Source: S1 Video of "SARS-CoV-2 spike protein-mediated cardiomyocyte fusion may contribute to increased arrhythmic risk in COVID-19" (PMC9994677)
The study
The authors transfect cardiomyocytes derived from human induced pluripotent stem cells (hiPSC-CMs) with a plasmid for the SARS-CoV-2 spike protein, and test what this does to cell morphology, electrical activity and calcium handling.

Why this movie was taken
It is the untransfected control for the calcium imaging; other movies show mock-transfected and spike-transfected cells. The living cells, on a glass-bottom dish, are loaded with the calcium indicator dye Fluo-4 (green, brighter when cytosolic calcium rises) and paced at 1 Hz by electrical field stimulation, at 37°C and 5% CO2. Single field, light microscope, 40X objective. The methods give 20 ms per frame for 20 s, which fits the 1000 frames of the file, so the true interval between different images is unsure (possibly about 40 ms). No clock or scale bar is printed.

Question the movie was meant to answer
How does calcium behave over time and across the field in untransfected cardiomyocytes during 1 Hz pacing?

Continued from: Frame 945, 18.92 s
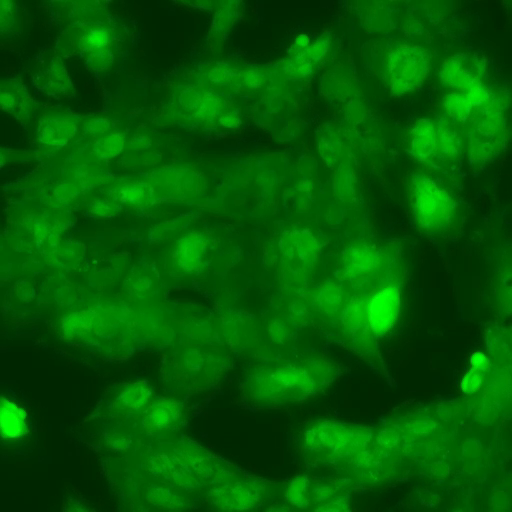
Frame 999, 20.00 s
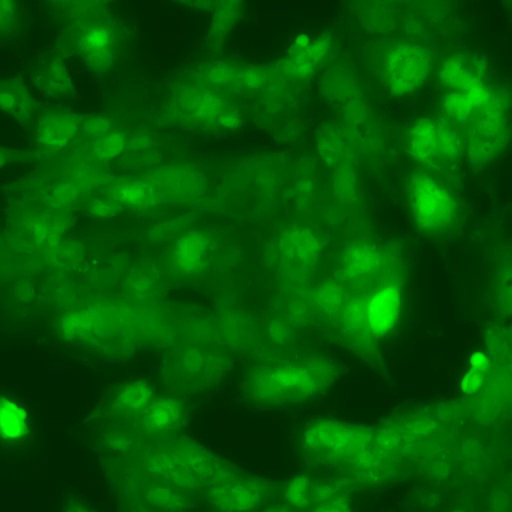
The paced myocytes produce a twentieth transient with no missed beat, extra release or alternans. Fluo-4 is lowest near 19.16 s, half risen by 19.26 s, highest near 19.53 s and half-way down by 19.84 s. At 20.00 s about a fifth of the rise still remains, and the cells are dimmer than at 18.92 s, as expected because this point is about 0.08 s later in the cycle. Calcium is therefore still being cleared just before the next beat. With no resting plateau resolved, the "full return to baseline" I set as a test cannot be confirmed at 1 Hz.

Across the recording, the untransfected sheet makes one transient per second, almost synchronous between cells: the start is staggered by only about 0.06 s, in the same order each beat. Transient size falls smoothly by about 6%, probably from dye bleaching or loss, without a rising trough. Response size differs from cell to cell: the blebbed, compact and two-lobed cells respond weakly. Such local differences are thus part of this control and need not imply a spike effect elsewhere.

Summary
This sheet of untransfected hiPSC-derived cardiomyocytes turns a regular stimulus into repeated calcium release and contraction. Fluo-4 shows twenty transients in 20 s, 1.00 s apart with almost no jitter. Each starts from a trough about 0.12-0.16 s into the second, is half risen 0.1 s later, peaks near 0.50-0.53 s and decays over about 0.6 s, until the next release. Known biology suggests the sequence: depolarisation opens L-type channels, ryanodine receptors amplify the calcium entry, and SERCA and the sodium-calcium exchanger clear the cytosol. None of these proteins is imaged.

Myocytes beside the upper cleft shift slightly within about 0.1 s of the rise and return before Fluo-4 has fallen, so the contraction is shorter than the dye signal; the gaps themselves do not open. There are no missed beats, alternans, rising trough or local extra releases, so release and removal probably balance. The transient shrinks smoothly by about 6%, most likely from fading dye. The compact cell responds weakly throughout, as does what can be read of the partly saturated blebbed cell. The two-lobed cell pulses no more than the sheet around it and changes shape slowly.

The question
The movie answers the question clearly for rhythm, largely for synchrony and partly for the rest. Calcium rises once per second across the whole excitable sheet. The start is not quite simultaneous: the myocyte beside the upper gap and the far end of the lower sheet lead, and cells near the tapered cell and the spindle-shaped cell follow about 0.06 s later, in the same order each beat. Slow conduction or slower early release could explain this; at one or two images it cannot be called a wave. Response size differs locally. The troughs at 2.12, 10.14 and 19.16 s show no resting plateau, so full recovery between beats remains unproven. In the mock-transfected control movie the signal almost flattens before the next beat, so slow decay is not shared by every control field. Pulses are not marked, so capture is inferred. If pacing was 1 Hz, 25 distinct images per beat confirm about 40 ms per image. The uncalibrated dye limits calcium levels. This control alone cannot show a spike effect.

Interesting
1. Probable nuclei rise and fade about 0.05 s later than the nearby cytosol. The same delay is known in human stem-cell-derived ventricular cardiomyocytes, where calcium appears to diffuse in from the cytosol (PMC6466844), and it could pace calcium-dependent transcription. I am confident of the lag, less of its size, because cytosol overlies the nuclei. The bright oval body is not an example: its long bright phase comes from saturation, and its unsaturated part keeps step with the tapered cell. Confocal line scans with a nuclear stain and a nucleus-targeted indicator would test this.

2. The two-lobed cell's upper lobe becomes rounder, larger and brighter between 0.00 and 20.00 s while its lower lobe dims, and the myocytes around it keep beating. This may be blebbing in an injured, uncoupled cell. The shape change is clear; its cause is not, because a loose cell could simply turn. Longer imaging with a membrane-integrity dye, annexin V and a gap-junction dye-transfer test would help.

3. The compact cell, with dark vacuole-like spots, barely pulses beside active myocytes and is not saturated. It could be stressed or a non-myocyte; my confidence is low. Troponin staining afterwards, with voltage imaging and caffeine, would separate poor excitability from poor calcium release.

